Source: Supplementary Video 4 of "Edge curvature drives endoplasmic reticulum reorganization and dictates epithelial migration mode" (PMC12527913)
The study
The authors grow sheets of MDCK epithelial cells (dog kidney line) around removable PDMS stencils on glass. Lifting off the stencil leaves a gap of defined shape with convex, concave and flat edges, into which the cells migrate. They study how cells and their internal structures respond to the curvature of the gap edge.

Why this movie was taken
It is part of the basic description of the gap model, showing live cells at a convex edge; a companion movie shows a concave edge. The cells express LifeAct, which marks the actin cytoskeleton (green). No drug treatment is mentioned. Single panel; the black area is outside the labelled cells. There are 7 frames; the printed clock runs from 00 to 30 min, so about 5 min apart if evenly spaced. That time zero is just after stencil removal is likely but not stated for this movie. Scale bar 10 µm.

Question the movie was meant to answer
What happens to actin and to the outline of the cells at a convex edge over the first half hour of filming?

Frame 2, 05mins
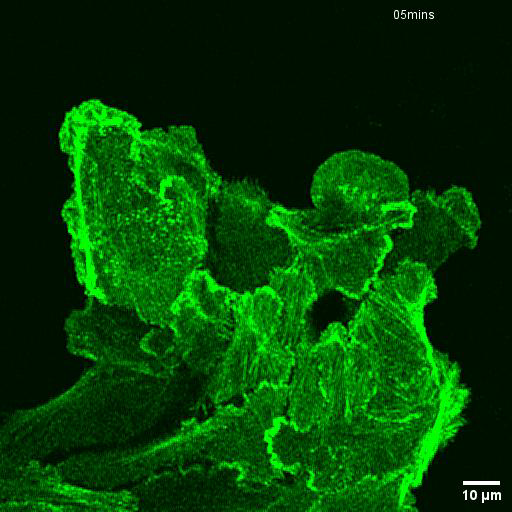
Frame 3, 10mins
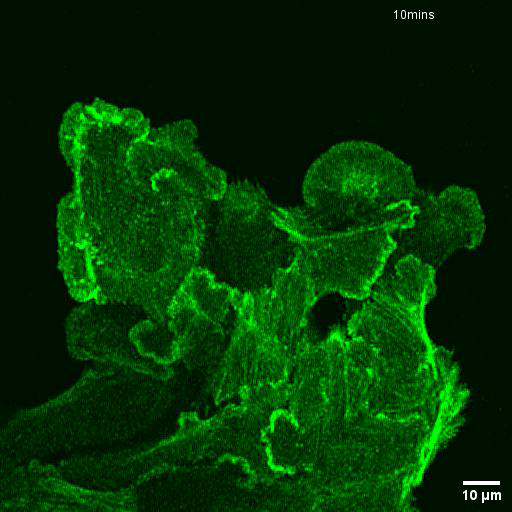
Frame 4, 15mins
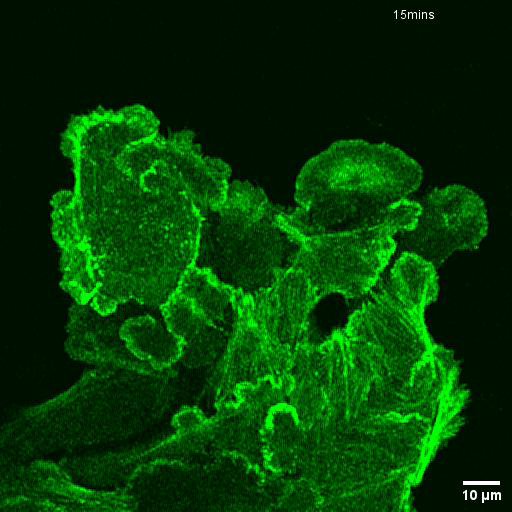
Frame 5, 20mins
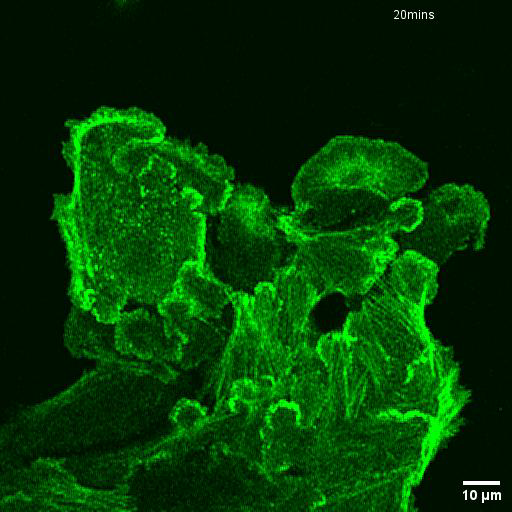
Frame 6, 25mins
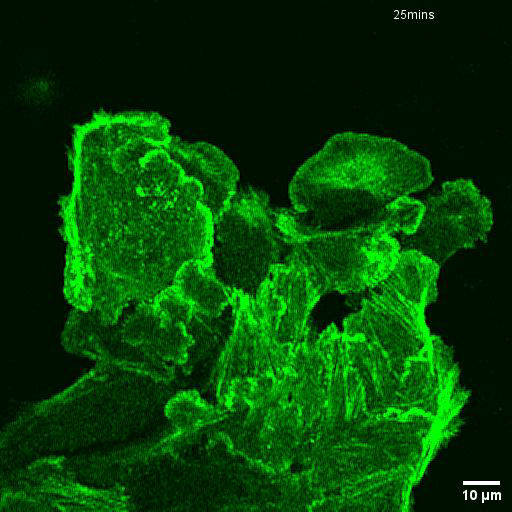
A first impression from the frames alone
An internal actin front moves toward the tip while the free tip retreats. Frames: a short LifeAct hook appears inside the cell outline at 05 min. It stays recognisable at 10 and 15 min, becomes a beaded ring-like outline at 20 min and a scalloped rim at 25 min, and is a bright band beneath the tip at 30 min. By eye it drifts roughly 9-10 µm toward the tip over 25 min while the outer tip draws in and becomes bundled. The notes treated the hook, the scalloped rim and the band as separate ruffles; their order and positions suggest one persistent travelling structure. Inference: it could be the lamellipodium of a cell climbing over or under the front cell, or an actin wave or dorsal ruffle crossing one cell. If a neighbour is overrunning the tip, or a wave is taking its actin, that might help explain why this most exposed point does not advance. The 5 min spacing leaves continuity unproven.

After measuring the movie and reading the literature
Internal actin line moves outward behind cell tip
In one group of kidney cells at an outward-bulging gap edge, a bright actin line inside the group moved about 11 µm outward in 25 minutes while part of the exposed tip pulled back; it may be the margin of one cell sliding across its neighbour, but this movie cannot prove that.

What cannot be settled comes first: this single-colour movie, with one frame per 5 min, cannot show which cell owns each actin line, and the one overlap test possible, additive brightness, came out negative. The finding is one front in one movie.

The front of the sheet holds a large cell with a blunt tip and a dimmer shoulder lobe at its right. The actin hook seen by the first reader does move. On the 115-deg ray its peak lies at 6.0, 9.3, 12.1, 13.2, 15.2 and 16.8 µm in frames 2-7, net 10.8 µm, with drift of about a pixel. Of 244 local rays, 55 carry such an advance in true order and none in reverse; the mean over shuffled orders is 2.4. Not every ray is clean: order fails at 100 deg, a step is too long at 130 deg, and the right flank first steps back at 20 and 45 deg. Advancing fronts also occur elsewhere in the same field.

The description needs two changes. The front does not only head for the tip: parts of it move right, and by 25-30 min it runs into the large cell's right margin, while a fainter arc joined to the shoulder moves left. I infer two overlapping margins, at about 60%. A dorsal ruffle in one cell remains a real rival, given the open curled end, the brightness result, and a second internal front that vanished by frame 6. Also, the tip does not retreat as a whole. From frame 2 to 7 its left and centre pull in by up to 6 µm, its right corner advances by up to 3 µm, and on the front's own ray the tip band stays put in frames 4-7. The front is still 8.8 µm behind that band at the end. That it overruns the tip is not supported; a remote effect is untested.

None of three actin-readable movies shows the same advance. Two have internal contours; the one in Video 6 lasts an hour but hardly moves, and the order test in the concave movie finds no excess. Any role of convex shape is therefore untested.

I found no report of it in the paper passages read; Extended Data Fig. 1c uses this movie but crops the cell out of the time-lapse. The peer review file could not be read. The nearest opened paper, PMC8784505, already measures growing and shrinking overlaps in two-colour LifeAct MDCK sheets. What is left is a new setting for a known behaviour, if it is overlap at all. Two-colour mosaic cells with fast z-stacks would decide.

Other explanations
1. Dorsal ruffle or actin wave within one cell, about 27%. For: open curled end; non-additive brightness; another internal front in this field (x about 275, y about 440) moves left, then is gone by frame 6; fibroblast ruffle waves slow as they grow and can stall near cell edges. Against: junction with the cell margin in frames 6-7. Speed does not decide it: 0.18 µm/s in a check is for clusters inside wavefronts, and 5-min sampling gives net motion only.
2. Separate ruffles that line up, about 9%. For: hook, beaded ring and rim differ in shape; order fails on the 100-deg ray. Against: order test.
3. Focus or brightness change, about 4%. For: brightness changes in frames 1-3. Against: ordered movement continues in frames 3-7 with stable registration.

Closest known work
Nearest, opened: PMC8784505. In sheets of mixed LifeAct-mCherry and LifeAct-EGFP MDCK cells it shows cryptic lamellipodia as overlaps between neighbours and measures their area, increase and decrease over 10 h. Same: MDCK, LifeAct, moving sheets, growing and shrinking overlaps. Different: two colours prove overlap. What is left as new is only the setting (a convex gap tip in the first half hour) and the apparent opposite motion of two margins, seen once.
PMC10173786 (opened): Arp2/3- and WAVE-2-dependent lamellipodia-like folds at MDCK junctions, about 0.8 µm, much smaller.
PMC4289068 (opened) and PMC5481797 (opened): circular dorsal ruffles as propagating actin fronts; the model for rival 1.
PMC10482382 (not opened; title and opening only): migration mode at convex and concave edges. Farooqui and Fenteany 2005: known only as a citation in PMC8784505.

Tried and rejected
Drift: rejected. Chance alignment: unlikely by the order test. Contact of front with tip as the cause of retreat: not supported. Overlap by additive brightness: came out negative. Uniqueness of this front: rejected; at a 5 µm threshold, 10 of 400 rays elsewhere in the main movie also hold advancing chains (permuted mean 1.7, P=0.001). Those rays point in random directions, so their reversed counts (9 here, 6) are no null and are not used as one. Same event in the concave Video 3: no excess (2 of 400). Same event at 1-min sampling in Video 6: contour persists but hardly moves. The ring and the vanishing front in a check were judged by eye, not tracked.

